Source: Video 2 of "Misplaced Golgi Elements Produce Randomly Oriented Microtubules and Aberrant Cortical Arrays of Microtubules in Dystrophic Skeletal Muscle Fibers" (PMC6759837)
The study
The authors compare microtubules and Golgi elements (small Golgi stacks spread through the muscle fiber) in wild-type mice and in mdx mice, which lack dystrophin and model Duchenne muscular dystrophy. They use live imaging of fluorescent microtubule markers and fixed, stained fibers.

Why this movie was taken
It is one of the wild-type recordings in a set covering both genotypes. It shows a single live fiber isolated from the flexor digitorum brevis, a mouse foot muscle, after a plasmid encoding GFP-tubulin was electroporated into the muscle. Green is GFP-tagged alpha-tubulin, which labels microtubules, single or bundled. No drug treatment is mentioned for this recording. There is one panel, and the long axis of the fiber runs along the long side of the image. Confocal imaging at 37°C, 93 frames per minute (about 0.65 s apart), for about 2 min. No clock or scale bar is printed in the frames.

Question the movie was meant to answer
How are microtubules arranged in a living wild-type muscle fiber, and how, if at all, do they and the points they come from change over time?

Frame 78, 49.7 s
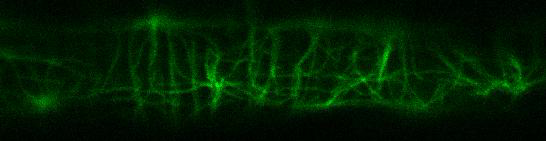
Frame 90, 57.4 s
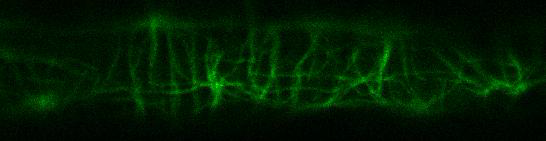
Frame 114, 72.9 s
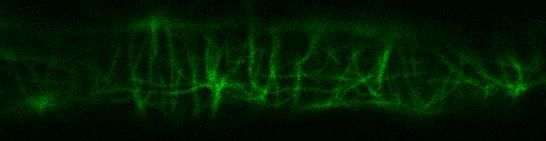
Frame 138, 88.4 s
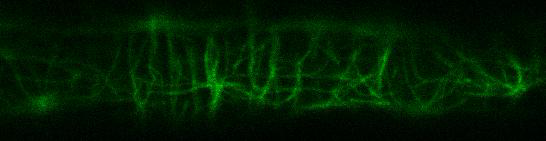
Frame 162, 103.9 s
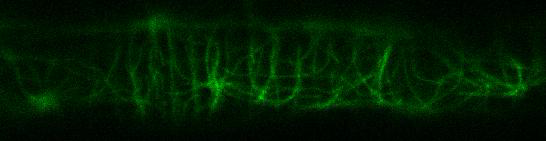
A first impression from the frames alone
Neighbouring transverse microtubules turn into J and U shapes that converge on the same compact focus. Frames: two neighbouring transverse bundles become joined at their lower ends as a U around 41-48 s, at the compact focus. The next transverse strand, straight at 72.9 s, bends the same way at about 83 s and reaches the line leading to that focus by about 92-99 s. The order suggests sequential recruitment of separate grid elements to one point. Inference: growing ends may be deflected along longitudinal tracks toward the focus, or motors or crosslinkers may pull them there. The fiber curves away near its edge, and growth along that surface could also make the ends turn.

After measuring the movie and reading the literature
Muscle microtubules bend between grid lines and focus
In one live mouse muscle fiber, microtubules form U and J shapes beside a fixed bright point, but only one of three arms was clearly extended toward that point by a moving front, and the paper's own model already draws such curves, so sequential pulling-in of grid lines is not shown.

The claim of sequential recruitment needs three tests that could not be run here: microtubule polarity, depth data, and a comparison of one focus with many random positions. The movie offers one focus and three arms, and only one of the three was clearly extended toward it by a front.

The shapes themselves are real. In a wild-type fiber with GFP-tubulin, two transverse strands form a U whose base is a fixed bright focus, and the next strand later becomes a J reaching the line to that focus. Drift is about one pixel.

The U is not a new joining of separate strands. The left strand was already linked to the focus in the first seconds, and a right stub was present. The right link dimmed and then returned, filling from the focus side in 20 of 20 jittered measurements. The left arm is mixed: over its whole length it brightens away from the focus (20 of 20), but its inner and middle pieces brighten toward it (20 and 16 of 20). The right strand above the link was unstable. The direction in which the U was built is therefore unsettled.

The J is the firm event. A front left the strand's lower end at 77-91 s and curved toward the focus in 20 of 20 runs, at 6.4 um/min by one method and about 4 by another. The next part of the arc had already brightened in the opposite order in 16 of 20 runs, so two fronts probably met.

A similar J formed in the same fiber at a longitudinal line with no compact focus. It controls for shape only, because it formed from the line up to the strand, the opposite direction. Bends were seen by eye in wild-type Videos 1 and 8, some near other bright junctions. Sharp turns of EB3 comets were rare in Video 6, 17 of 533, and only 3 went from transverse to longitudinal; the linker understates turns.

The source paper largely covers this. Its Figure 1 draws microtubules curving from Golgi elements onto transverse lines, and one growing toward a neighbouring element. It reports static centers, growth along stable microtubules, 7.8 um/min and 1.3 um bouts. Fig. 2B shows this movie but plots another line. Guided turning is known in fly neurons. What remains is the timing of one U and one J in one fiber. That the focus is a Golgi element, and that guidance, motors or the curved fiber edge cause the bend, is untested.

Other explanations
1. Focus recruits or pulls neighbouring strands: about 8%. For: J follows U at the same focus; J front and two left-arm pieces run toward it. Against: left link present from the start; right link refills from the focus side; J shape also without a focus. The needed comparison with random positions, with polarity, could not be run on one focus.
2. Curved fiber edge or focal plane shapes the J: about 30% as a contributor, can coexist with the main explanation. For: arc lies at the lower border, y 100-104. Against: the other J at y=81 is inside the border. No z data.
3. Sideways bending or zippering: about 20% as a contributor. For: strand ridge at y=96 moves from 295 to 291; at the right J a branch sweeps into line at 87-95 s. Against: steady advancing front in the J.
4. Drift, bleaching or compression: under 5%; about 1 px drift.

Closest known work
PMC6759837 (source, opened) is nearest: static nucleating centers, growth along stable microtubules, curved microtubules in Fig. 1. Left as new: only the timing of this U and J, and one front curving toward a focus.
PMC7394546 (opened in passages): fly neuron plus ends turn along adjacent microtubules through Kinesin-2 (64.2% of comets, 9.1% on knockdown). Same kind of turning; other cell, toward the axon.
PMC10171867 (opened in passages): mouse FDB fibers, intersections as nucleation sites, EB3 growth; no turning in the passages read.
Oddoux et al. 2013, J Cell Biol: not available at the two ids tried; known only through checks.
PMC4715342, PMC6533735: listing only.

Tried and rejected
My first reading, that the U is mostly outgrowth from the focus, was narrowed: the left arm's pieces disagree and the right strand is unstable on jitter.
The no-focus J as a control for direction: near the strand it brightens from the longitudinal line upward in 16 of 18 usable runs, and the whole path gave no consistent order, so it controls shape only.
Straight-path kymographs at x=274 and 297 showed no swinging ends. The x=383 strand gave no clear front.
EB3 linking, Video 6: 533 tracks, 17 turned over 40 degrees, only 3 transverse-to-longitudinal; frame shuffle gave 0 tracks. The linker favours straight paths; attraction to a focus was not tested.
J speed depends on method: about 4 um/min by threshold, 6.4 by step time.

